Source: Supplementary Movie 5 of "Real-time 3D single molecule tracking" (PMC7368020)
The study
The authors develop a microscope (3D-SMART) that scans a focused laser spot rapidly over a small volume, estimates a molecule's position from its photons, and moves a piezoelectric stage to re-centre it. They test it on dyes, proteins, DNA and RNA in solution. No cells are filmed.

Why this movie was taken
It is the RNA test. An RNA of about 1.2 kb, designed with eight Spinach2 aptamer repeats, is mixed with DFHBI-1T, a small molecule that becomes fluorescent when bound to the aptamer, in 75 wt% glycerol. Top: the 3D trajectory, axes in µm; line colour changes along the path, presumably with time (not stated). Bottom left: fluorescence intensity (kHz) against time (s), on an axis running to about 67 s. Bottom right: photon counts at individual XY laser scan positions, a 5 by 5 grid with colour scale 0 to 20. This is a plotted readout, not a camera image.

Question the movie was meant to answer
How does a single labelled RNA move in solution, and how does its fluorescence behave while it is followed?

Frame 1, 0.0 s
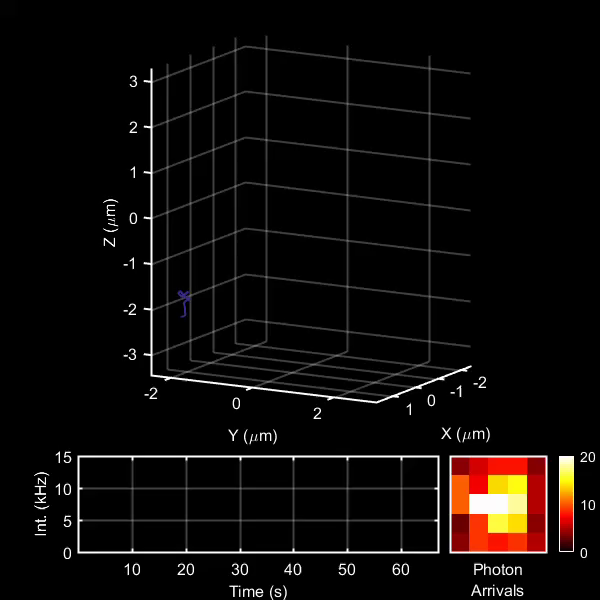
The system is a single RNA of about 1.2 kb, free in viscous glycerol, and its glow depends on its fold. From other work, each Spinach2 repeat folds around a G-quadruplex that clamps DFHBI-type dyes flat. Free dye loses its excitation energy by twisting and stays nearly dark, whereas bound dye fluoresces. The eight repeats could hold up to eight dyes, but how many are folded and occupied here is unknown. Bound dye can also photoisomerise, leave and be replaced from solution, so the RNA may outlast any one dye's emission. The experiment asks how solvent collisions move this RNA and whether its signal holds steady, fades or fluctuates.

At the start, at least one repeat is evidently binding dye, because photons concentrate near the middle of the scan, reaching about 20 counts, and fall off toward the corners. That pattern fits one small emitter held near the centre of the scan. The RNA has already covered a short, kinked path spanning roughly half a micrometre in Z, near −2 µm, which fits thermal jostling slowed by glycerol, although so short a path cannot exclude drift. The intensity trace is still empty, so it cannot yet show the signal's stability or the number of active dyes.

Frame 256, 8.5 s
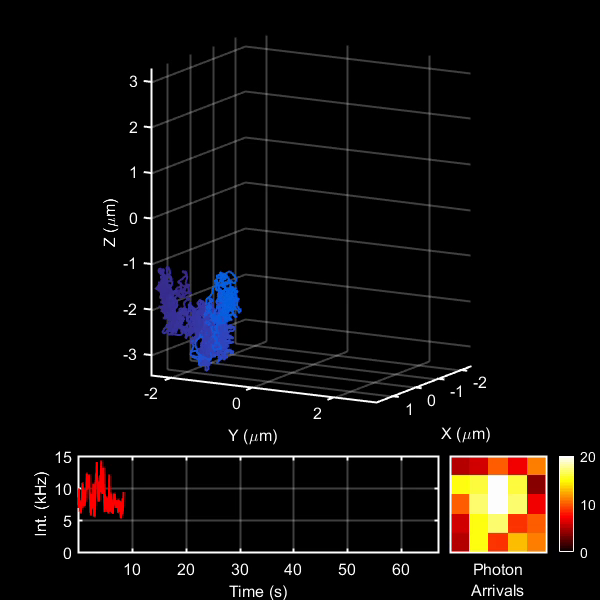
The RNA is diffusing: collisions with the solvent push it in uncorrelated directions, so it doubles back and fills small regions before moving on. It shifts about 1.2 µm sideways in the first 4–5 s while working down to roughly −3 µm in Z by about 4 s, lingers low until about 6.5 s, then climbs back to around −1.3 µm by 8.5 s. That reversal argues against steady drift as the main motion, which the first short path could not exclude. Its sideways steps give a diffusion coefficient near 0.06 µm²/s. Over fractions of a second it scatters further in Z than sideways, by an amount that hardly grows with time, so about 0.3 µm of the vertical spread is probably localisation error rather than travel.

The RNA never goes dark. Its signal bursts between about 6 and 14 kHz, peaks near 4 s, then drops around 5–6 s to a mean near 7.5 kHz. The outermost scan positions still collect about 6 counts each, so up to 5 kHz may be background, and dye emission probably varies more than the total suggests. Changing numbers of emitting dyes, through photoisomerisation, loss and rebinding, could explain this. The lower level is not yet evidence of permanent bleaching.

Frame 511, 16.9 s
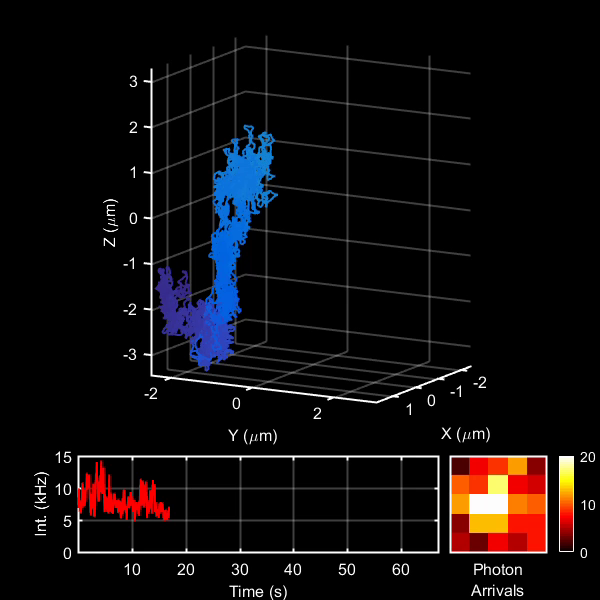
The RNA keeps diffusing and makes a long net climb, from around −1.3 µm to about +1 µm in Z by 14 s with excursions to +1.7 µm, then stays in a broad cloud around +1 µm until 16.9 s, reaching +2 µm at its highest. The climb is uneven, with a pause near −0.6 µm at about 9–11 s, as random steps can produce. Slow convection or drift could have helped, since the RNA moves only about 0.7 µm sideways meanwhile, but the stall argues against steady flow. Its sideways steps still give about 0.07 µm²/s, so the tall vertical path does not by itself show a faster molecule: part of it is axial localisation error, and the rest may be a chance run.

The signal rises to about 11 kHz in abrupt bursts between roughly 11 and 14 s, then falls to 5–7 kHz. That recovery weakens permanent bleaching as the full explanation for the earlier drop. Averaged photon counts stay centred in both the bright and the dim spell, which argues against sideways mis-centring and favours a real change in emission, probably dye exchange. The RNA remains lit, probably with fewer active dyes.

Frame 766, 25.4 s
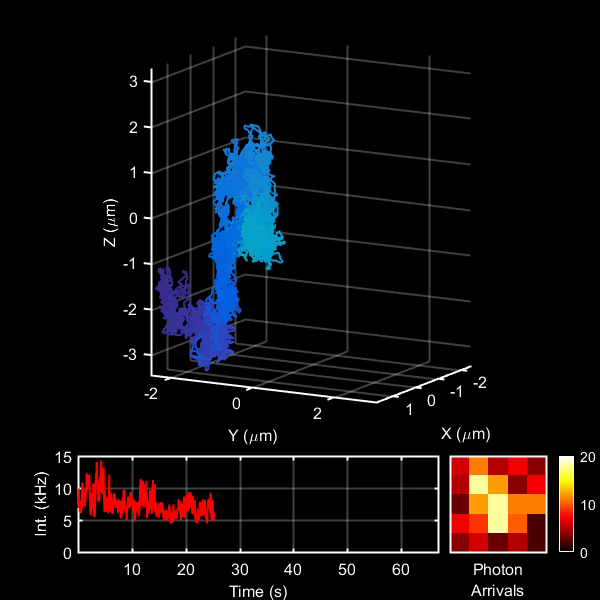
The RNA reverses its climb: from near +1 µm it works down to about 0 µm in Z by 19 s and around −0.5 µm by 20.5 s, then fills a dense patch there until 25.4 s. Sustained upward flow would not return it, so this supports diffusion as the main cause of the earlier rise, although slow changing convection remains possible. Falling about 1.6 µm in 3 s, then staying for 5 s in a patch only about 1 µm across, fits chance steps at roughly 0.1 µm²/s without any binding or trapping.

The dyes' output still fluctuates reversibly, rising to about 9 kHz near 20 to 21 s, falling to 5–6 kHz, and recovering near 24.5 s before dipping again. Averaged over each dim spell, scan counts weaken at the centre without shifting to one edge, which favours weaker emission over sideways mis-centring, perhaps through dye isomerisation and exchange. Successive peaks near 14, 11 and 9 kHz suggest that recovery is incomplete, probably with fewer repeats emitting together.

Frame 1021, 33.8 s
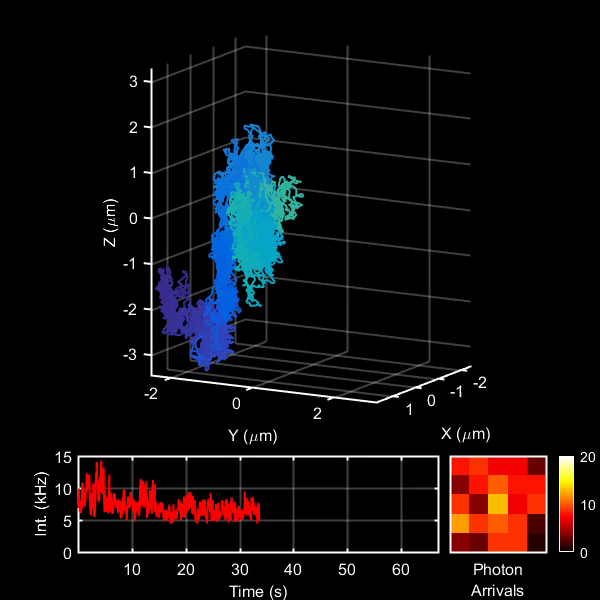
The RNA is still diffusing freely, revisiting space it has already explored and then leaving it. From its patch it sinks to around −1 µm in apparent Z by about 28 s, with one spike to nearly −2 µm too brief to be read as travel, then returns to around 0 to +0.5 µm by 29.5 s and about +0.7 µm by 31 to 33 s. It then makes a fresh sideways excursion of nearly 1 µm, whose split between X and Y is unclear in this view. The sideways steps still fit less than 0.1 µm²/s, and the departure shows that the patch was not a lasting trap.

Dye emission now looks level, mostly 5–8 kHz with a brief rise to about 9 kHz near 31 s. Its mean has held near 6.5 kHz since about 16 s, so the decline that followed the first bursts has largely stalled. Loss and replacement of active dyes may roughly balance. Free-dye background could supply much of this, since the scan corners, where the RNA should contribute little, still collect counts equivalent to about 4 kHz over the whole scan. Averaged over seconds, photons stay centred on the RNA at a steady level, so it remains tracked.

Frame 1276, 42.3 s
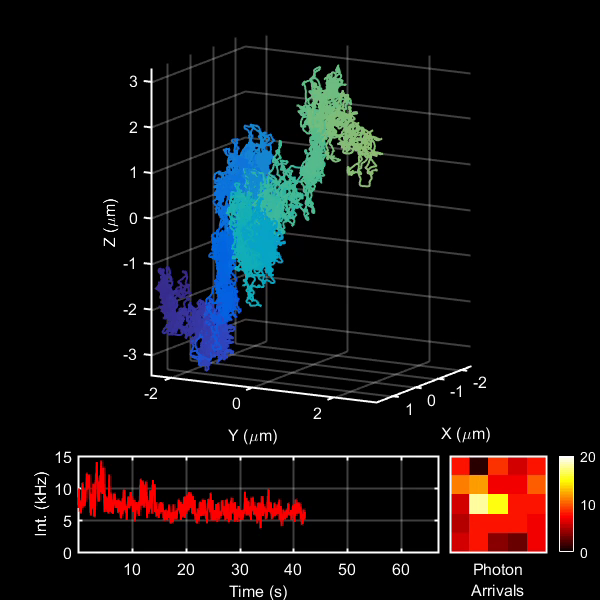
The RNA leaves the region it had been revisiting and diffuses into new solution. After lingering between about 0 and +1.5 µm until roughly 35 s, it moves sideways, then climbs to about +3.3 µm in apparent Z by 38 s. It hovers there until about 39.5 s, turns back by 41 s, and moves sideways and down to near +1 µm by 42.3 s, having travelled about 2 µm sideways in all. The sustained part of the climb, about 2 µm in 2 to 3 s, is unusually large for roughly 0.1 µm²/s, though one such run in a long path is possible. Brief convection could have helped, but the reversal and lateral wandering weaken any steady vertical flow.

Dye emission stays mostly at 5–8 kHz, with a short peak near 10 kHz around 35 s, so this rapid travel neither loses nor clearly dims the RNA. This fits dye exchange balancing loss. Single scan maps swing strongly and shift off centre while intensity stays level, as expected when each position collects only about 5 to 20 photons; averaged maps stay centred throughout the run.

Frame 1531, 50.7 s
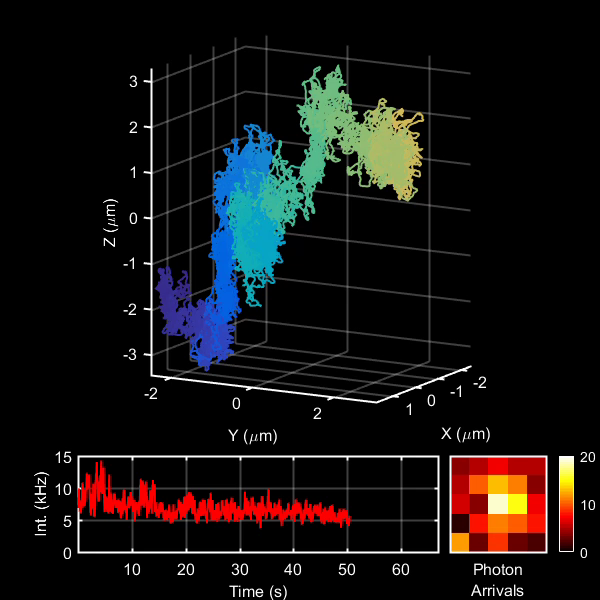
The RNA has stopped travelling far and diffuses back and forth through one region of solution. From near +0.7 µm in apparent Z it climbs to about +2.3 µm by 43.7 s, dips briefly to near +0.5 µm around 44.5 s, then refills the same cloud and spreads to its far side after about 48 s. The cloud's height of roughly 2 µm is partly axial localisation error, but its sideways width of more than 1 µm is real wandering, too broad for an RNA stuck to a surface, and a random walk can linger this way by chance. Sideways steps here still give about 0.07–0.09 µm²/s, the same mobility as before, so nothing has visibly captured or released the RNA.

Dye emission slips from a mean near 6.5 kHz to about 5.5 kHz after 48 s, the lowest sustained level so far. Dye loss may be slightly outpacing replacement, though the drop is small. It matters more if about 4 kHz is background, because the RNA's own share would then be only a couple of kHz. Photons still peak near the scan centre at 50.7 s, so the RNA remains lit and tracked.

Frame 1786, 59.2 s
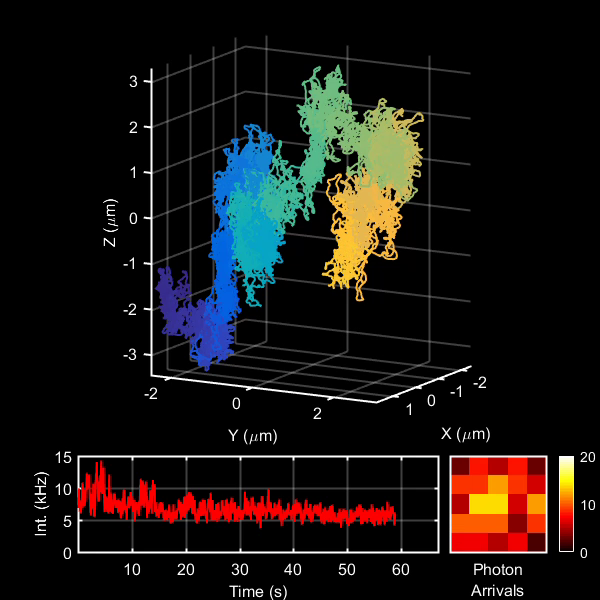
The RNA has escaped the cloud it was refilling and diffuses into lower solution, which shows that cloud was not a lasting trap. It moves about 1 µm back sideways by 53 s, touches about −1 µm in apparent Z near 53.3 s and is up near +0.5 µm by 54 s. It then sinks to around −0.5 µm by 56 s, rises briefly toward +1 µm at 57 s, and works down to around −1.2 µm by 59.2 s. Repeated falls and recoveries point to solvent collisions rather than settling or steady flow. The plunge to nearly −1.8 µm near 56.2 s is over within about half a second, too fast for this RNA's diffusion, so it is probably mostly axial localisation error. Sideways steps give about 0.1 µm²/s, within the scatter expected from one path.

Dye emission holds at about 5–7 kHz, with a slight rise near 58 s, so my suggestion that dye loss was outpacing replacement is not supported: the dip near 50 s did not deepen. Probably a few repeats keep emitting through dye exchange, though without clear steps their number remains unknown.

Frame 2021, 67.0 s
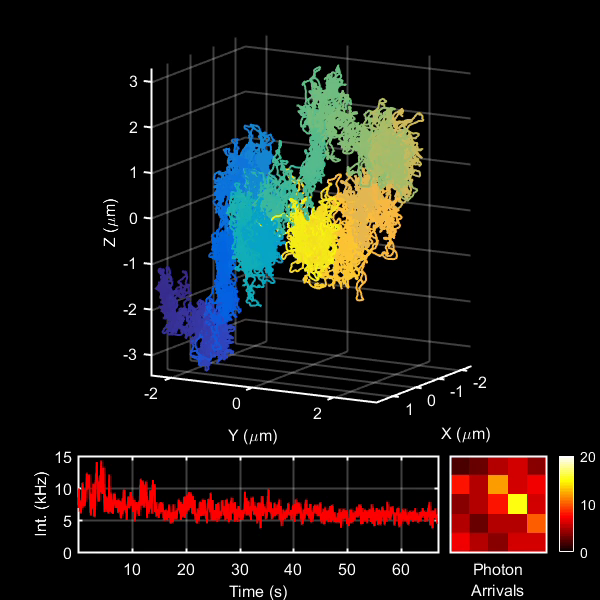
The RNA diffuses sideways from its low point, about 1 µm by 61.5 s, then spends the rest of the record refilling one region of solution. It leaves about −1.2 µm and reaches near 0 µm in apparent Z by 60.5 s, then wanders mostly between −1.5 and +0.5 µm. Around 65.5–66.3 s it makes a short sideways run out of the patch, and by 66.5 s it is back inside. Filling this patch in roughly 6 s fits about 0.1 µm²/s once axial error is allowed for, so chance lingering explains it without binding. The path overlaps earlier territory in this view, but depth could separate them.

Dye emission stays near 5–6.5 kHz even as scan counts turn weak and diffuse at 65.7 s, then peak off centre at 67.0 s, as expected from few photons and imperfect centring. The whole trace shows a mean near 6.5 kHz from about 16 to 45 s and near 5.7 kHz from then to the end, so replacement probably almost offsets dye loss. The averaged scan still has a clear central peak, so the RNA is lit to the end. With no final drop to background, the number of active repeats remains unknown.

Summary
The system is an RNA of about 1.2 kb with eight Spinach2 repeats. From other work, a Spinach aptamer holds DFHBI-type dye flat so that it fluoresces, and light can drive the dye out (PMC8016939), after which a fresh one can bind (PMC4661537). Solvent collisions move the RNA through viscous glycerol.

The RNA wandered low in the volume until about 8.5 s, then climbed to around +1 µm in Z by 14 s, touching +2 µm near 16.5 s. It came back down by about 20.5 s and filled a region around −0.5 µm until about 28 s. It moved sideways, reached about +3.3 µm near 38 s, and lingered in another cloud from about 43 to 51 s. It then moved back sideways, descended unevenly and refilled a last patch from about 60 s to the end. It left every earlier patch, which argues against lasting binding.

Dye emission peaked near 14 kHz at about 4 s and burst again to 11 kHz at 11–14 s. Its mean then held near 6.5 kHz until about 45 s and near 5.7 kHz to the end. It never visibly dropped to background.

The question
The movie answers this partly. The motion is clear: the RNA moves by what looks like free three-dimensional diffusion, with reversals and chance lingering (16.9, 33.8, 50.7 and 67.0 s). Sideways steps give about 0.06 µm²/s. Vertical motion suggests 0.10–0.15 µm²/s, but carries about 0.3 µm of scatter that does not grow with time, probably axial localisation error. Brief convection remains possible.

The fluorescence lasts at least 67 s: large early bursts give way to a steadier signal (full trace at 67.0 s). Photons stay centred in bright and dim spells, so sideways mis-centring is not the main cause, but dye exchange, photoisomerisation and axial focus cannot be separated. Scan corners suggest that up to about 4 kHz is background, so the RNA's own emission may have fallen by about half. Without clear single-dye steps or a final loss, neither the number of active repeats nor that this is one RNA is proven. The paper's Movie 3, a blinking two-dye protein, shows that such steps are obvious in this kind of plot when they occur.

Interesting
1. Fluctuations shrink as emission falls: early swings span several kHz, later ones about 1–2 kHz, partly counting noise. Fewer repeats may be switching, or exchange may have reached a steady state. Confidence is moderate for the change, low for the cause. Vary dye concentration and laser power, and compare RNAs with one, four or eight repeats.

2. The RNA moves more slowly than one RNA should. Assuming a viscosity near 30 mPa·s, 0.06–0.12 µm²/s implies an apparent radius of roughly 60–120 nm. A 1.2 kb viral RNA measures only about 9–12 nm (PMC5113152), which predicts about 0.6–0.8 µm²/s. The same measurement on the paper's 1385 bp DNA in PBS gives about 4 µm²/s, as expected, so the scale is probably sound. Several RNAs held together is one guess, since long aptamer arrays can aggregate in cells, although eight-copy Broccoli did not visibly do so (PMC8336797); tracking may also favour slow, bright objects. Confidence is moderate that it is slow, low for the cause. Analyse many molecules, vary magnesium and RNA concentration, and track calibrated beads in the same solvent.

3. The early path is narrow, while later clouds are broader and looser. The RNA's shape or mobility may have changed, but sideways steps rise only slightly as photons fall, so chance or poorer localisation is more likely. Confidence is low. Compare diffusion between time windows after correcting for localisation error, and repeat with a permanently dye-labelled RNA.

